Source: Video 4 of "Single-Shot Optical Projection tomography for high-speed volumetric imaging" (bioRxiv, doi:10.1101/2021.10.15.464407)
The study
The authors build a low-cost optical projection tomography system that records 8 projection views at once on 4 cameras, without rotating the sample, and computes a 3D volume from each shot (TwIST algorithm). They test it on flowing ink and living zebrafish embryos.

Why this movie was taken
It shows live imaging of a wild-type zebrafish embryo, 4 days post fertilisation, awake, not anaesthetised and in a water-filled tube. No fluorescent marker is used: contrast is absorption of transmitted white light, largely from natural pigmentation. Left: one rendered view of the reconstructed volume. Right: a single camera projection at the same time points. Intensity is inverted, so brighter means more absorption. Recording was at 62.5 volumes/s (one every 16 ms); no clock or scale bar is visible in the frames supplied. The source recording is unsure: the caption says Video 7 (embryo in a wide tube), but the main text links it to Video 3 (0.8 mm inner diameter tube, 8 ms exposure).

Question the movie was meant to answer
What movement, if any, can be followed in the reconstructed embryo, and how does it compare with the direct camera view?

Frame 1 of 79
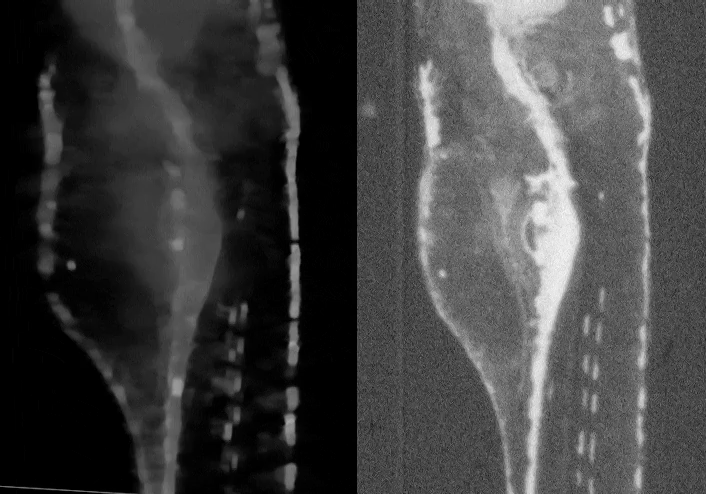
This is the trunk of a live zebrafish larva seen roughly side-on, with the head toward the top and the back along the right edge of each view. Melanophores, neural-crest-derived cells packed with light-absorbing melanin, supply most of the contrast. They line the back as a dorsal stripe, sit as paired short dashes along the flank (probably the left and right lateral stripes), and form a heavy central band, most likely the ventral stripe over the gut and swim bladder. The outermost belly line is probably the yolk-sac stripe, bounding a belly still swollen by yolk, liver and gut. The dense mass at the head end may be part of an eye, and the faint rounded structure behind it an ear.

At this age the heart typically beats two to three times a second, blood circulates, the gut can contract, and an awake larva can swim in bursts. Sampling every 16 ms is fast enough to follow a heartbeat, but unpigmented tissue must displace pigment or change absorption to be noticed.

The body is straight, with no bend suggesting a swim stroke, though one frame cannot show movement. The reconstruction recovers the main stripes, but breaks them into blocks and loses the fine branching pigment that the camera resolves beside the central band.

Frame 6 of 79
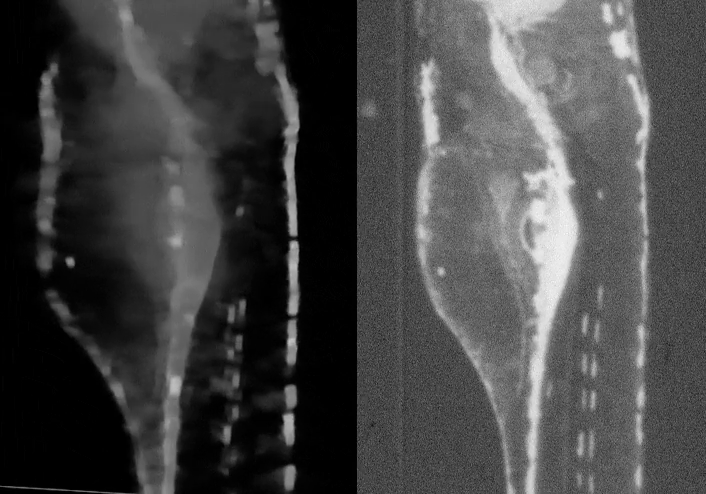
The larva is awake and beating, although it goes nowhere. In the camera view a pale band, probably a pectoral fin spread edge-on, crosses the flank just headward of the yolk at frames 3 and 6 and is gone between them. The rear dashes and tailward dorsal stripe swing a few micrometres toward the back with each spread and toward the belly in between. A rhythm 48 ms long, about 20 per second, is in the range of swimming muscle, whereas drift in still water would not return so regularly. The whole trunk also leans slightly toward the belly. Pigment cells keep their spacing; 80 ms is far too short for them to migrate.

In front of the yolk, the heart is filling a chamber. In the camera view a small rounded patch beside the ventral pigment grows steadily greyer over the interval, probably because haemoglobin-laden blood is collecting there. Part of one fill does not yet show a beat. The reconstruction shows a noisy rise at the same place and follows the rhythmic body movement.

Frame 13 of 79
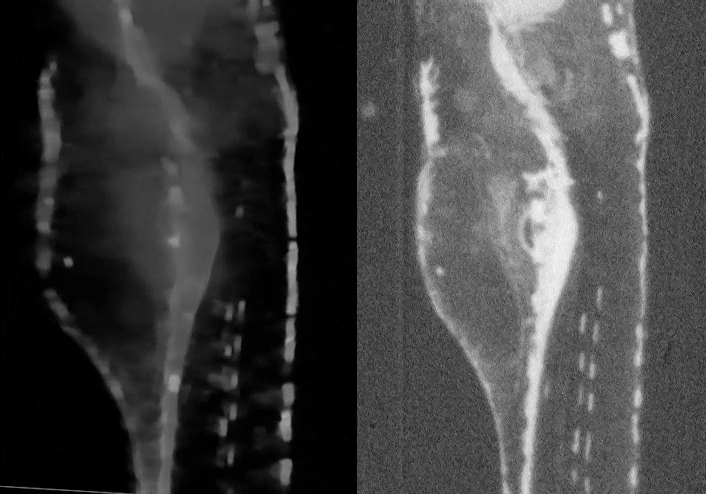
The larva keeps up its small, rapid beat. The tail end swings toward the belly at frames 7, 10 and 13 and back toward the dorsal side at frames 9 and 12, when the pectoral fin band reappears in front of the yolk. The bellyward deflection seen at the end is therefore one half of a repeating stroke, not the start of a new bend. Head-end pigment moves much less than tail-end pigment, so trunk muscle is probably flexing the body, although some of the sway could be recoil from the fins. In other zebrafish larvae, slow swimming combines shallow tail bends with alternating fin spreads (PMC3281131). Trunk muscle bends the body mainly sideways; this oblique side view catches only part of that motion.

The reconstruction reproduces the tail swings. In the camera view the rounded patch in the heart region goes on darkening, which fits a chamber filling slowly with blood, and it has not yet emptied.

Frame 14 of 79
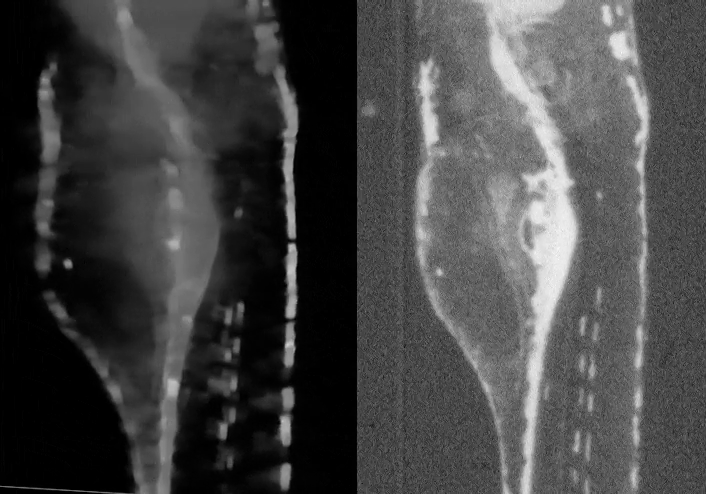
The larva is between strokes: the trunk barely changes its bend over this 16 ms step, with the tail end starting back from its bellyward swing. The pectoral fin is folded, since no band crosses the flank in front of the yolk. The belly spot and dorsal-stripe gap move slightly tailward together, part of the fore-and-aft rocking that accompanies each beat.

The rounded patch in the heart region is now at its greyest, so the chamber that has been filling is close to full. Pigment around the swim bladder keeps its shape and spacing, giving no evidence of gut contraction. In the reconstruction, the central stripe just headward of the swim bladder gains a more distinct patch. The camera shows no new pigment there; the patch has been dimming each time the fin spreads and returning as it folds, so it tracks the beat rather than any pigment change.

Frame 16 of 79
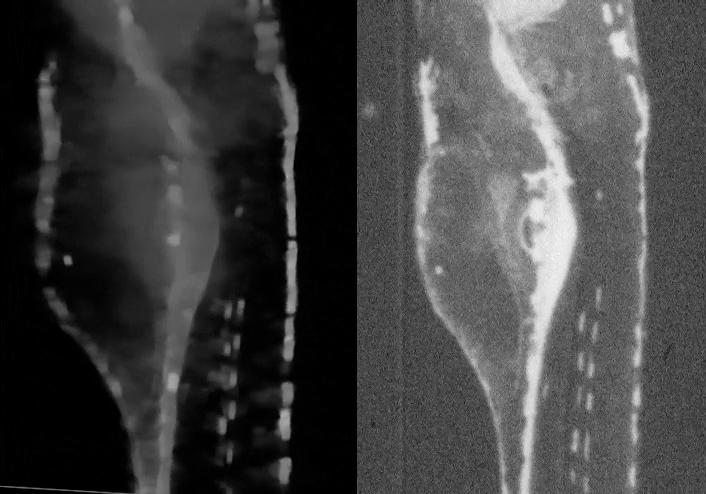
The heart begins a transfer of blood from one chamber to the next. In the camera view the rounded patch pales over these 32 ms, while the tissue beside the front belly pigment, headward and ventral to it, turns greyer. The two changes are opposite, so a loss of sharpness or a body tilt does not explain them. The patch is probably the atrium contracting and the darkening area the ventricle receiving its blood. The reconstruction shows the ventricular side darken as well.

The beat of the body continues. At frame 15 the pectoral fin spreads and the tail end swings toward the back; by frame 16 the fin has folded and the tail end has swung past its previous position toward the belly. The belly spot, swim-bladder pigment and dorsal-stripe gap jump headward on the first step. A reversal within 32 ms is what a beat of about 20 per second should give.

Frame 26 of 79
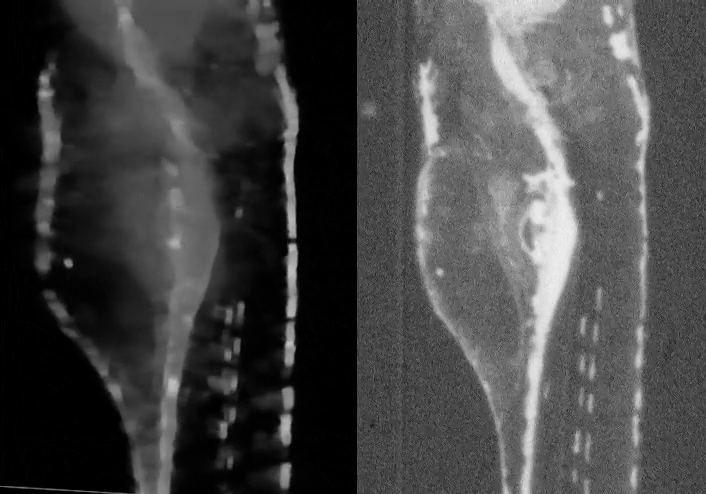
The heart carries a beat through. In the camera view the rounded patch, probably the atrium, empties by frame 18 and leaves a pale pocket, while the area beside the front belly pigment, probably the ventricle, becomes fully grey by the same frame. The ventricle stays full until about frame 21 and then pales, as a third spot further headward darkens between frames 21 and 24. Atrium, ventricle and outflow thus darken in turn, the order in which blood passes. The atrium only starts to refill at the end. Ventricular emptying begins about 0.11 s after the atrium started to contract. The reconstruction shows the atrial and ventricular changes, so they are not peculiar to one camera.

The body goes on beating every 48 ms or so: the pectoral fin spreads at frames 18, 21 and 24, each time with the tail end toward the back, and the fore-and-aft rocking follows. The bend eases and renews with each stroke; comparing only the ends of the interval makes it look like slow recoil. Swim-bladder pigment keeps its shape, giving no sign of gut contraction.

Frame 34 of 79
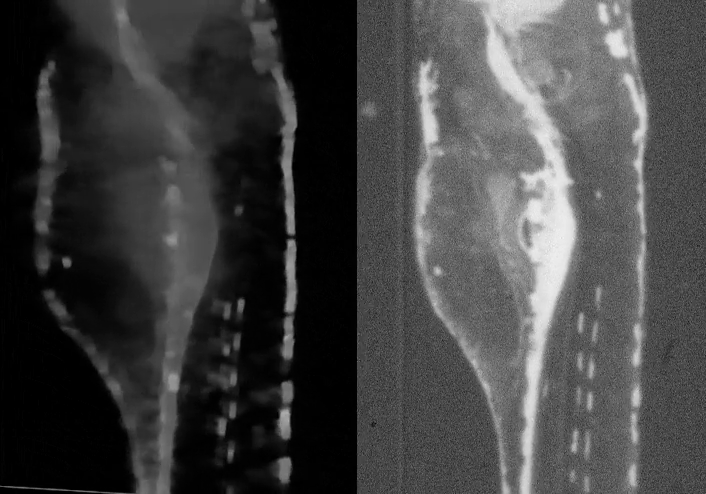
The heart is between contractions and refilling. In the camera view the rounded patch, probably the atrium, returns and darkens steadily while the neighbouring ventricle is pale and the headward outflow spot fades. Its return after an emptying is what the next cycle should bring.

The fin and tail beat continues, with the pectoral fin spread and the tail end toward the back at frames 27, 30 and 33. On top of it the whole trunk leans slowly: slightly toward the back until about frame 28, then toward the belly, a little more at the head end than at the tail. This slower sway could come from uneven strokes, posture or the surrounding water. The ear becomes clearer in the camera view, with a curved edge beside a rounded spot, probably an otolith or part of the ear wall turned into a better view. The reconstruction follows the lean and shows the atrial area darkening, with strong flicker in step with the beat, but it does not show the ear detail.

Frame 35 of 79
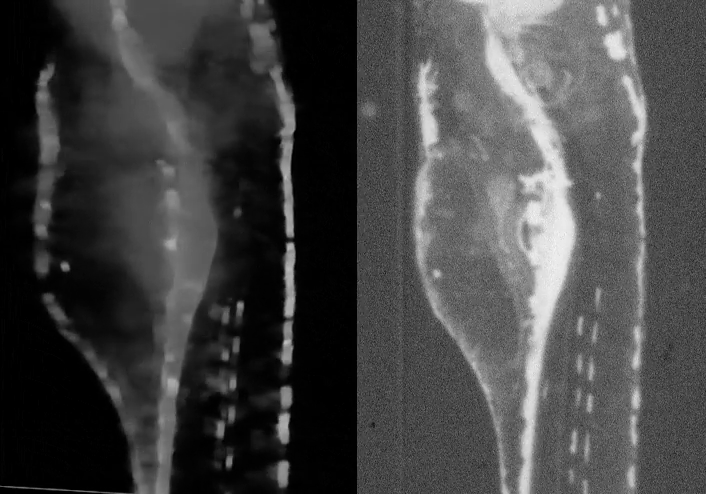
The larva slips tailward while its slow lean toward the belly continues. Over these 16 ms the belly spot, swim-bladder pigment and dorsal-stripe gap move together, and the trunk hardly changes its bend. The pectoral fin is folded, so this is the interval between two spreads, and the slip belongs to the fore-and-aft rocking of the beat. More of the ear's curved edges come into view, probably the otic wall or developing canals turning relative to the light, since the ear could not remodel this fast.

The rounded patch in the heart region persists and becomes, if anything, slightly greyer. The atrium therefore still holds its blood and has not contracted. The reconstruction follows the tailward slip, and its patch on the central stripe headward of the swim bladder sharpens again as it did earlier in each beat. The camera shows no new pigment there.

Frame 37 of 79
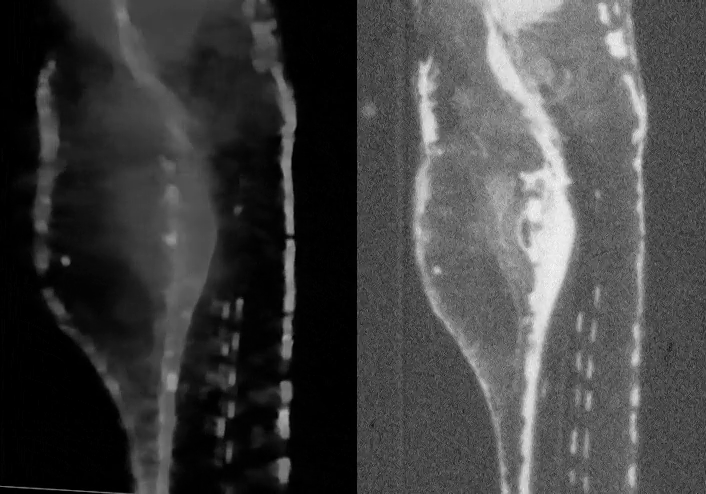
The larva completes another stroke. At frame 36 the pectoral fin spreads and the tail end swings toward the back; at frame 37 the fin folds and the tail end swings toward the belly. The belly spot, swim-bladder pigment, dorsal-stripe gap and front flank dashes move headward progressively, reversing the last slip. Because the reversal arrives in step with the fin and tail, the larva's own beat explains it better than water rocking the body.

The slow lean toward the belly has stopped deepening. The ear's curved edges and the rounded atrial patch look softer in the camera view, but the whole texture softens, and the patch keeps most of its absorption. The atrium therefore stays full. The swim-bladder pigment keeps its arrangement, giving no sign of gut contraction. The reconstruction follows the headward movement and exaggerates it.

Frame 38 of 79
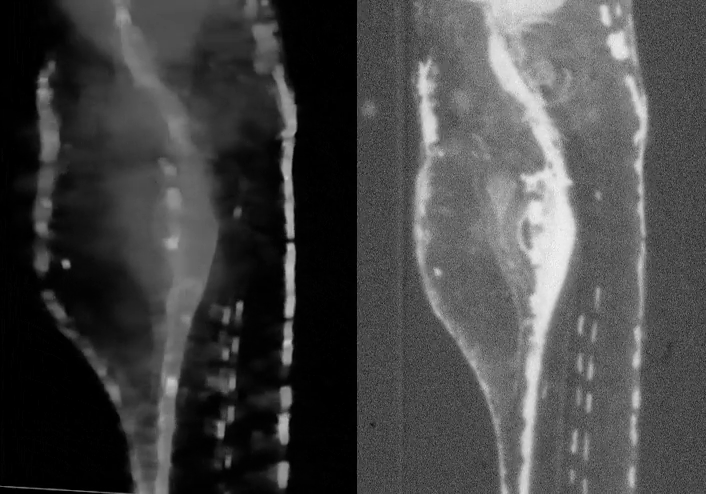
The larva rocks slightly tailward again between fin spreads. The belly spot, swim-bladder pigment and dorsal-stripe gap shift together and the trunk gains no new bend, while the body edges a little toward the back. The movement takes one 16 ms step and is larger in the reconstruction than in the camera view. The reconstruction may show more because it is viewed obliquely, so side-to-side sway hidden from this camera can appear as a lengthwise shift.

The rounded patch, probably the atrium, is clear and full, and the ventricle beside the front belly pigment remains pale, as expected just before an atrial contraction. The ear edges and a tapering grey band beside the swim bladder, probably gut wall, sharpen in the camera view at the same time, so the crisper edges are partly an image change. The patch's absorption, however, has been building since the last beat. The gut band does not visibly narrow or move.

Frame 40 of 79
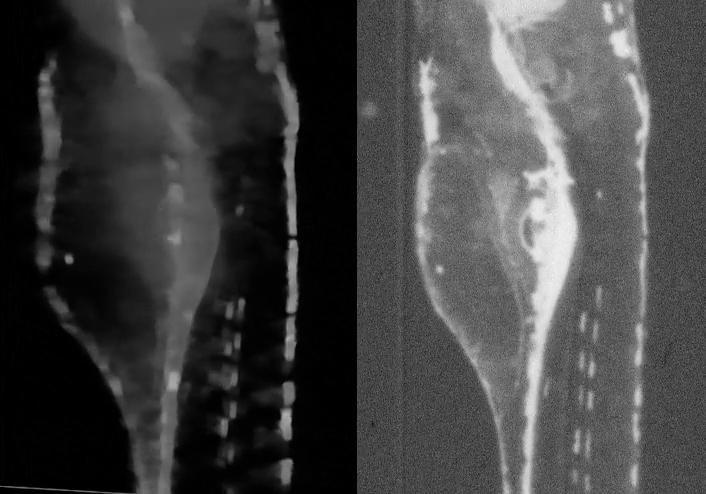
The atrium contracts again. Over these 32 ms the rounded patch pales while the area beside the front belly pigment, probably the ventricle, darkens. The ear edges, gut-wall line and yolk boundary stay sharp, so softening is not the cause, and the same opposite changes occur in the reconstruction. The previous contraction began at frame 14 and this one at frame 38, so the interval between beats is about 0.38 s, a little over 150 beats per minute.

The larva makes another stroke meanwhile: the pectoral fin spreads and the tail end swings toward the back at frame 39, then both return. The belly spot, belly line, flank dashes and dorsal stripe also shift headward and toward the back together, so a slower whole-body sway is added to the stroke. The reconstruction exaggerates the headward part, and its patch on the central stripe headward of the swim bladder dims as the fin spreads, as before.

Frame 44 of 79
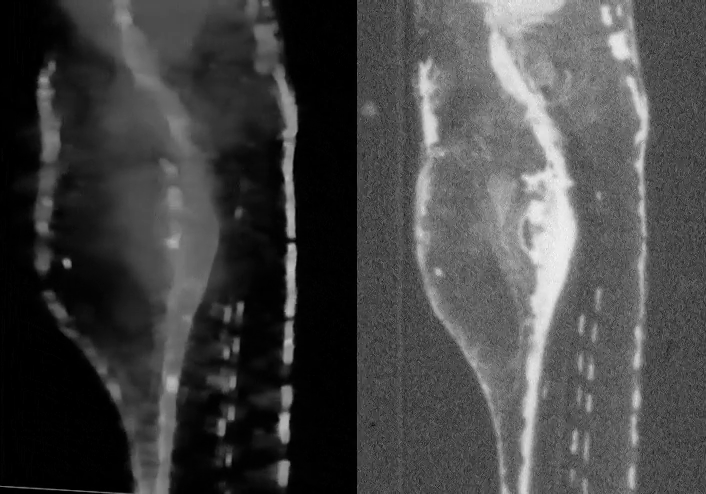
The ventricle finishes filling. In the camera view the area beside the front belly pigment becomes fully grey by about frame 42, while the atrial patch empties to a pale pocket next to it. The pocket matches the one left after the previous contraction, about 0.38 s earlier, so it is a repeating stage of the heartbeat and not a chance change in texture. The grey area stays full to the end, and the outflow spot further headward is still pale, so the ventricle has not yet ejected. The reconstruction shows the same darkening and paling.

The fin spreads at frame 42 with the tail end toward the back; the tail end then swings toward the belly over the last two frames. The lengthwise shifts, tailward, back and tailward again, keep time with this beat. The trunk as a whole also starts leaning toward the belly again after frame 41.

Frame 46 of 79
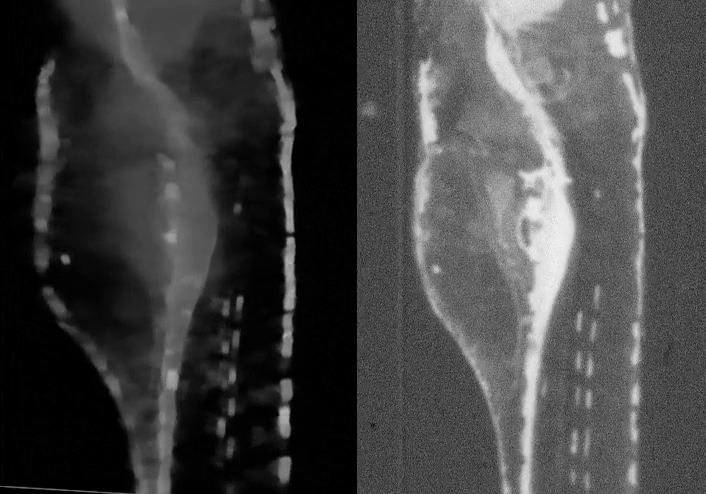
The ventricle begins to eject. In the camera view it is still grey beside the front belly pigment, with the emptied atrium as a clear pale pocket next to it, but the outflow spot further headward starts to darken on the last step. In the previous beat the outflow spot began to darken about 24 frames earlier, so outflow repeats on the same 0.38 s cycle as the chambers. The reconstruction shows the full ventricle and the pale atrium.

The fin spreads again around frame 45, when the tail end swings toward the back. On the last step the belly spot, swim-bladder pigment and dorsal-stripe gap jump headward together, as they do once in every stroke. The trunk also continues its slow lean toward the belly, more at the head end, so a gentle sway of the whole body is superimposed on the faster beat.

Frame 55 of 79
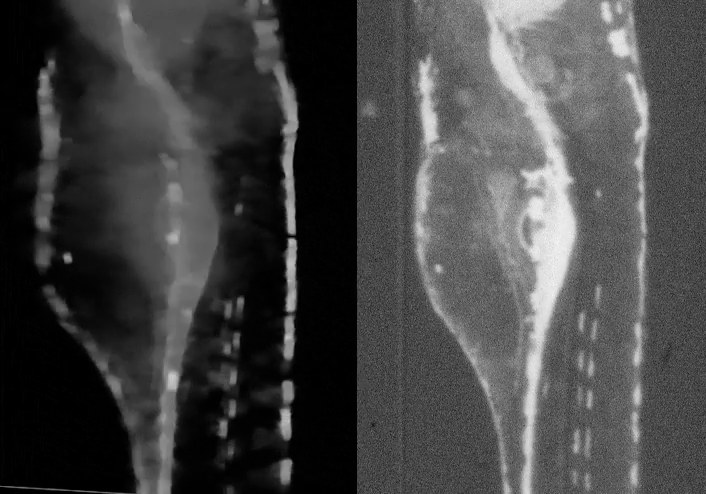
The heart completes its second beat. Over these 144 ms the ventricle beside the front belly pigment pales from about frame 47, the outflow spot headward of it darkens and peaks near frame 51, and the small rounded atrial patch refills toward the end. The order is the same as before: ventricle empties, outflow fills, atrium recovers. The chambers change in opposite directions while the ear stays visible, so neither softening nor a tilt explains them.

The larva beats about three times more. The pectoral fin spreads around frames 48 to 49, 51 to 52 and 54 to 55, and the body jumps headward and tailward with each stroke in both views. The reconstruction shows roughly twice the camera's lengthwise movement, with the excess growing toward the tail. That fits sideways sway of the tail seen obliquely better than random jitter. A slower whole-body lean toward the belly peaks near frame 48 and then largely reverses. The patch on the reconstructed central stripe flickers with the strokes and marks no new pigment.

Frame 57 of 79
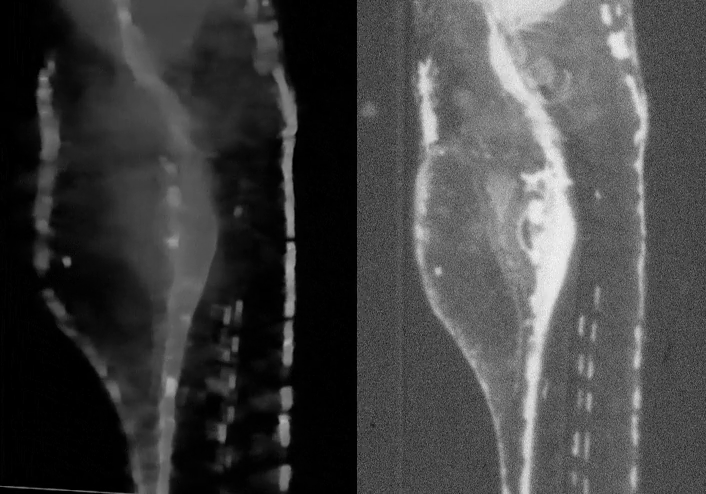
The larva passes through most of one stroke. From frame 55 to 56 the pectoral fin folds, the tail end swings toward the belly and the body slips tailward; by frame 57 the tail end is coming back. The reconstruction shows about twice the camera's tailward shift, as in the other strokes.

The heart is between beats and its atrium is filling. The small rounded patch near the front belly pigment stays in place and slowly becomes greyer, while the ventricle beside it remains pale. This matches the slow filling seen ahead of the earlier contractions. The ear's curved edge and the grainy band beside the swim bladder, probably gut wall, become clearer together, which points to image sharpness or a slight turn rather than activity in either organ. The gut shows no travelling constriction.

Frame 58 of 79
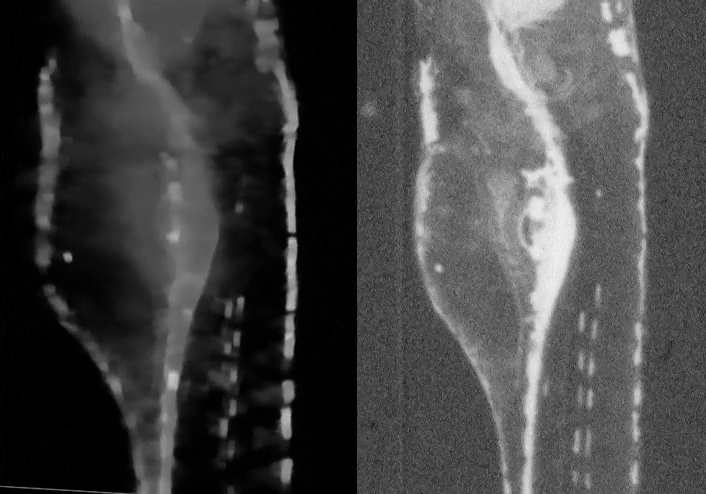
The larva makes the fin-spread half of a stroke. The pectoral band reappears in front of the yolk, and the belly spot, flank spot, swim-bladder pigment and flank dashes jump headward together, by roughly 5 µm in 16 ms, with a very slight shift toward the back. The same headward jump has accompanied earlier spreads, so it is probably the body's recoil to fin and tail movement rather than a push from outside. The trunk gains no clear new bend. The reconstruction shows the same direction with a larger shift.

In the heart region the small rounded atrial patch looks softer, but so does the ear's curved edge, and the patch's absorption does not fall. The atrium is therefore still filling and has not contracted. Swim-bladder pigment keeps its arrangement, and the gut shows no contraction.

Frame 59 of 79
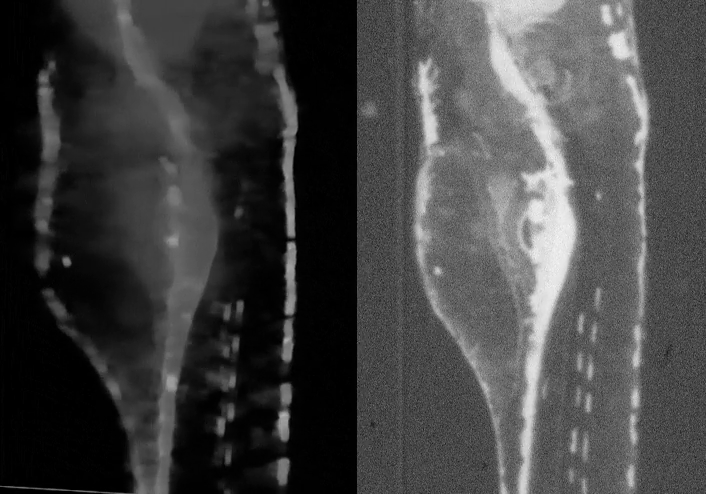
The larva's tail end swings toward the belly as the pectoral fin folds and the body slips tailward. In the camera view the rear flank dashes, rear ventral stripe and tailward dorsal stripe move clearly bellyward while the front of the dorsal stripe barely moves. The reconstruction shows the same gradient. This is the opposite half of the stroke just made, and its repetition at about 20 per second points to rhythmic muscle activity rather than one push of water. The bend is only a few micrometres in this view, which catches little of the true side-to-side motion.

The rounded atrial patch looks crisp again together with the ear edges, yolk boundary and gut-wall lines, so its sharpness is an image effect. Its absorption continues to rise slowly, as a filling chamber's should, and the ventricle beside it is still pale. The gut lines show no constriction.

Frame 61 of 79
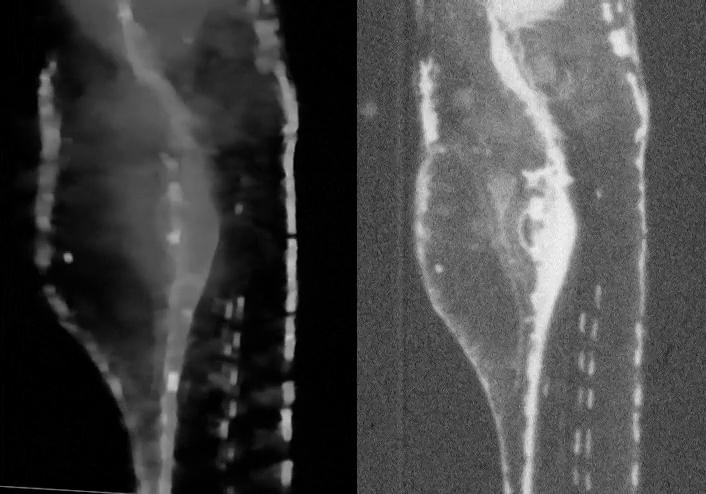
The larva's tail end swings back toward the dorsal side, and the pectoral fin spreads again at frame 61. The rear flank dashes, tailward dorsal stripe and tail end of the belly line move toward the back while the front dorsal stripe barely moves, in both views. The return takes the first step with almost no lengthwise slip; the headward jump comes on the second, with the fin. Flexing and unbending keep repeating with the fin, so this is one cycle of a continuing beat and not an isolated twitch followed by recoil. The swing beyond straight is slight because the in-plane bend is small and is combined with the slower sway.

The rounded patch persists and is now strongly grey, so the atrium is nearly full, as it was shortly before each earlier contraction. The ventricle has not begun to darken. Swim-bladder pigment keeps its arrangement.

